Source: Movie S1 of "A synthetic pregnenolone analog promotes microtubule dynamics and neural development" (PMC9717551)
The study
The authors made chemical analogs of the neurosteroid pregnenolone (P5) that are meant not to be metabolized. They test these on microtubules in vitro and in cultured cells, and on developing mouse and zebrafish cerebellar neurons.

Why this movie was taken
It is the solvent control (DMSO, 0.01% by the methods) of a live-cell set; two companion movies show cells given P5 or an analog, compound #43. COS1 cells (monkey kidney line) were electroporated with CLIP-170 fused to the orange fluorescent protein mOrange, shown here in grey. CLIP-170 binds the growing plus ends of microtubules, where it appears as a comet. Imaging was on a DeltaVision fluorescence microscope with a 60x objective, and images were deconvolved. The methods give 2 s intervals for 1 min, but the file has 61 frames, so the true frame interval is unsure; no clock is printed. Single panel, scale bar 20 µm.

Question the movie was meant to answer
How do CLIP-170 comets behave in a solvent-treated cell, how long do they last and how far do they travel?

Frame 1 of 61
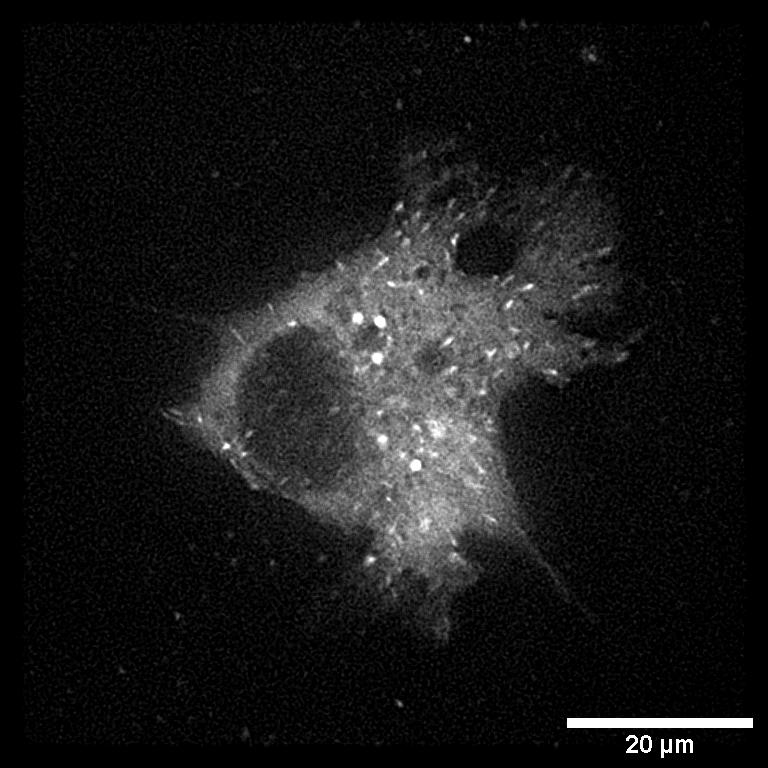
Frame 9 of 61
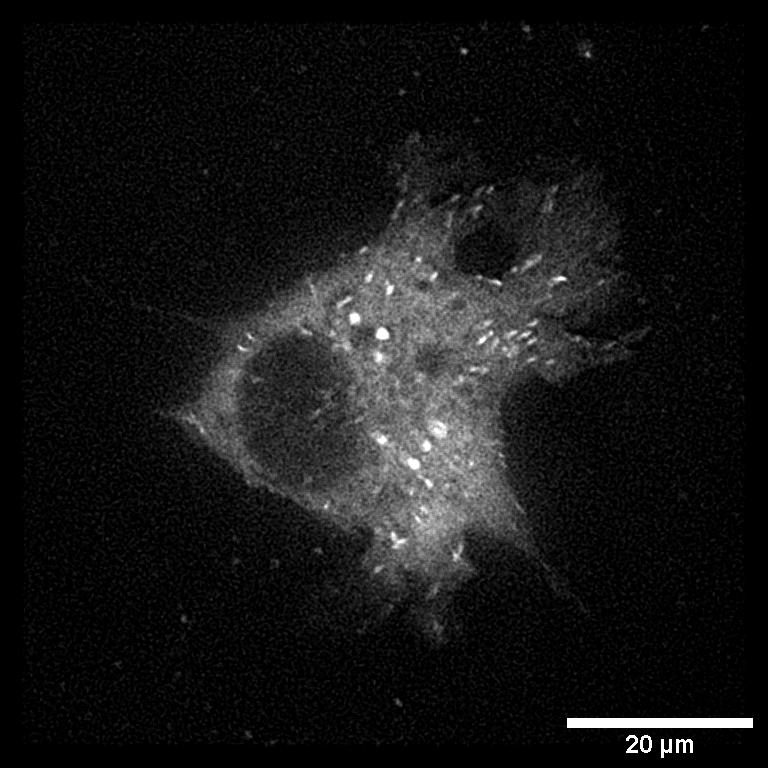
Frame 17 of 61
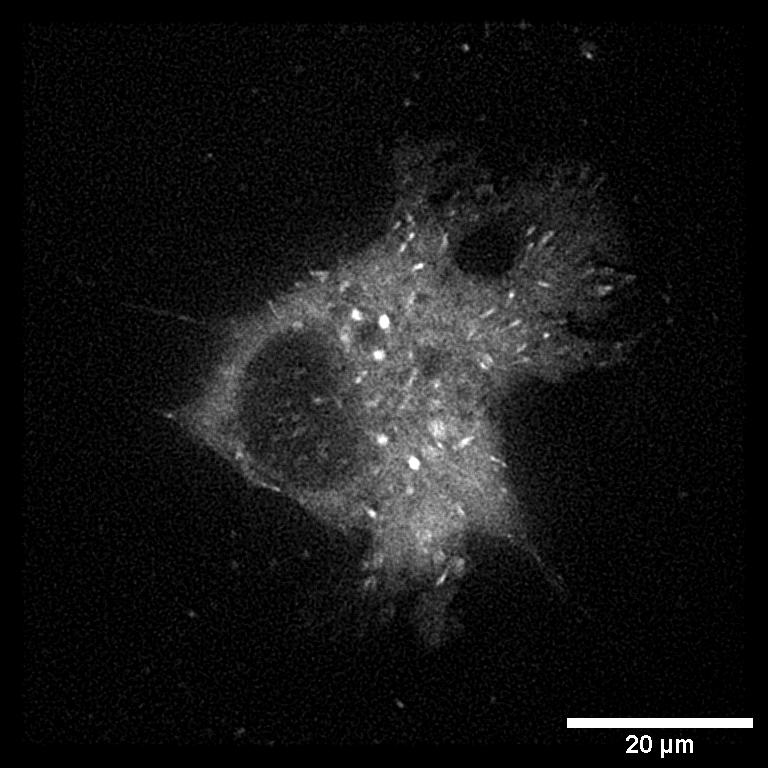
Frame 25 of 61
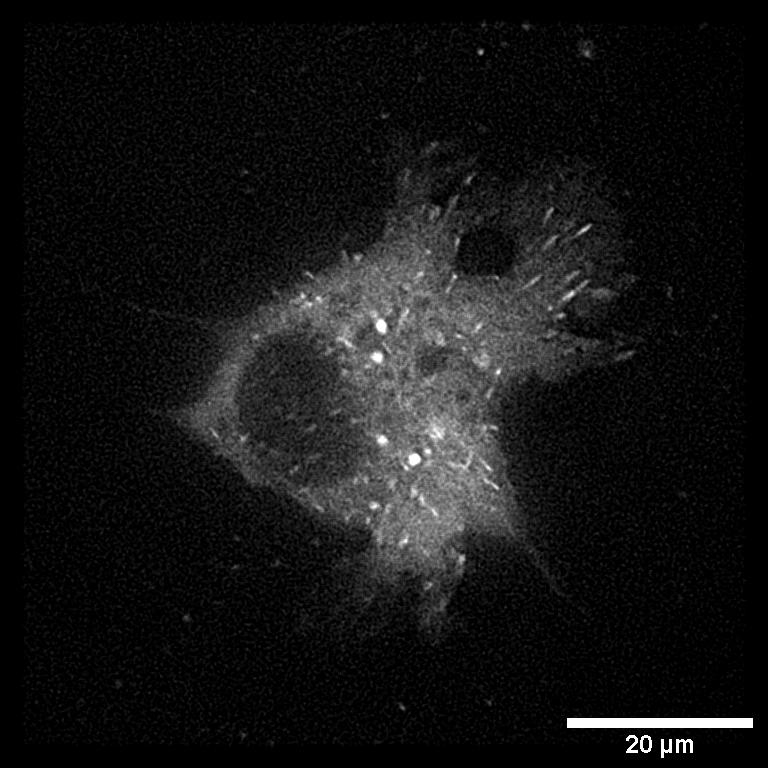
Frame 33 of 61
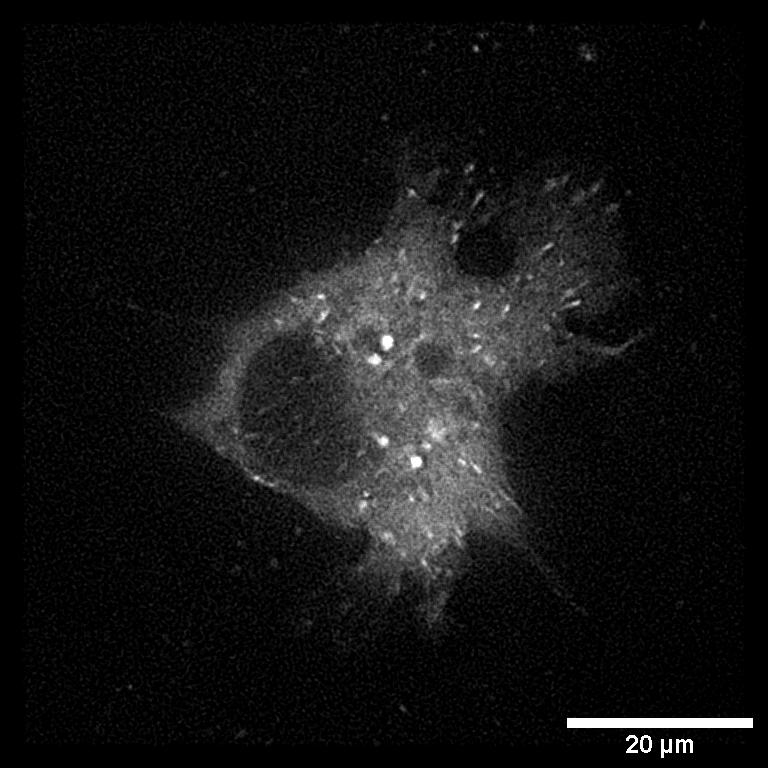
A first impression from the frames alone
A CLIP-170 body shuttles in runs and pauses at about comet speed in both directions. Seen: the body stays near one end of its arc through about frames 5-14. It then moves about 1.4 µm (frames 15-17), roughly 2 µm back (25-28), nearly 3 µm outward (33-37) and about 2.5 µm back (37-40). Its neighbour and the two bodies lower in the cell hardly move. Run steps are about 0.7-0.8 µm per frame, close to the typical comet step of 0.6 µm per frame, and the body sometimes looks elongated along its path (frames 16, 35, 38). Known: CLIP-170 binds growing plus ends, and comets can deform CLIP-170 patches in other cells (PMC8664194). Inference: the body may be pushed or dragged by growing tips that reach it from opposite sides. Opposing motors acting on a vesicle are the main alternative; the speed match is suggestive and rests on few runs.

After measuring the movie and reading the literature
One CLIP-170 body runs back and forth
In one control cell, one of five bright round CLIP-170 bodies beside the nucleus made five runs of 1.6-2.9 µm in alternating directions with pauses, and the motion looks more like ordinary motor-driven transport than pushing by growing microtubule tips, though neither cause was tested directly.

What cannot be tested here comes first: there is no tubulin label, membrane marker or inhibitor, so the cause of the motion is inferred, from one body in one cell.

The movie shows a COS1 control cell with CLIP-170 comets and five bright round bodies beside the nucleus. One of the five, on the rim of a small dark area, shuttles. Tracked in every frame, it runs 1.9 µm down (frames 1-5), 1.6 up (14-17), 2.1 down (25-28), 2.9 up (33-37) and 2.5 down (37-40), with pauses between. Its largest step is 1.14 µm; the other four bodies never exceed 0.62 µm and the two lower ones 0.28 µm. The dark area barely moves along the path. The observation is therefore confirmed, with one correction: the upper-left neighbour vanishes at frame 23 and returns at 42-46, probably leaving focus.

Is it pushed by growing tips? The speed argument is neutral. Averaged over three frames the fastest runs, 0.70-0.83 µm/frame, fall in the upper part of the comet range (median 0.59), although three single steps exceed the comet 95th percentile. The comet tracker found 13 of 16 planted comets. Only two tracks came within 3 µm, so the local comparison the idea needs is missing.

The better test is whether a comet accompanies the body. In 12 fast steps between frames 15 and 40, none shows a signal of median comet brightness ahead or behind, but four show a dim-comet signal. By run, two of five are clean, two are ambiguous, and the first has comet-like signal on both sides, including a spot that travels the opposite way. Signals of that size also occur in pauses. Comets closer than 0.9 µm or hidden under the saturated body could not be scored. The body is very slightly more elongated in run steps (1.37 against 1.30), yet its longest shape occurs in a pause. Tip pushing is thus not supported, but not excluded.

Runs, pauses and reversals along one path are what opposing motors do; purified dynein and kinesin-3 on vesicles are enough. I infer such transport at about 60%. Pulling by shrinking ends, or a sliding microtubule, would leave no comet and stays possible.

The P5 movie has no similar body in the frames viewed; the one in the #43 movie mostly drifts, with two larger steps when comets lie beside it. Fig. 3 plots only comet lifetime and track length, and the text passages read mention no bodies. The nearest paper opened, PMC8664194, describes CLIP-170 patches that deform, fuse and recruit dynactin; what remains new is one body's reversing runs. A lysosome would look the same.

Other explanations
1) Pushed or dragged by growing tips (the first reader's idea), about 13%. For: 3-frame speeds within the comet range; dim signal behind the body at 25-27 and a nub ahead at 35; comets deform CLIP-170 patches in NIH3T3 cells (PMC8664194); growing tips can displace beads (PMC7090928). Against: 2 of 5 runs without comet-level signal; a spot moving the opposite way in frames 2-4; needs opposed tips on one path.
2) Pulled by shrinking ends, or carried by a sliding or bending microtubule, about 17%. For: shortening ends exert 2-10 pN (PMC7090928) and carry no comet. Against: 5 runs in both directions need several such ends; not excluded by any measurement.
3) Rotation or flow of the dark area, stage drift or focus, about 4%. Against: neighbour and dark-area controls. A neighbour does leave and re-enter focus, so z motion may distort projected steps.
4) Identity swap or brief fusion with the upper-left neighbour, about 6%. For: a tail points to its position in frames 23-25 just as it vanishes. Against: flux hardly rises (16,920 to 17,759, then 20,398 at 31-36; saturated); it cannot explain runs 33-40, when the body is isolated.

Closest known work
Nearest, opened by passages: PMC8664194: GFP-CLIP-170 overexpression makes patches with fusion, fission and deformation, comets travel through them, and they recruit dynactin and EB1; no membrane label. Same: bright CLIP-170 bodies with comets. Differs: NIH3T3; no reversing runs of a compact body in the passages read. What is left as new: five measured reversing runs of one such body in a COS1 cell.
PMC10662051 (opened by passages): vesicles with dynein and kinesin-3 run, pause and reverse, elongating mainly in pauses. Same motion; in vitro, no CLIP-170.
PMC7090928 (opened by passages): growing ends push beads, shrinking ends pull; in vitro basis for rivals 1 and 2.
PMC12661437 (opened by passages): EB/CLIP-170 condensates; no transport in passages read.
Not opened, abstract openings only: PMC6519375 (CLIP-170 needed for outward movement of Met vesicles), PMC9452499 (lysosomes move both ways), PMC9859758 (yeast +TIP body on growing and shrinking ends).

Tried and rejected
Gaussian fit of the body: unstable because the core saturates; replaced by thresholded centroid. Two scripts crashed and were fixed. First crop missed the upper bodies. Comet speeds in S2 and S3 not obtained (a check returned nothing). The automatic elongation-speed correlation was cut off in the a check printout; the two means given were worked out by hand from its table. Cyan crosses in a check mark the next frame's position. My first draft called the runs comet-free; per-step counts do not support that for 3 of 5 runs, so it was withdrawn.

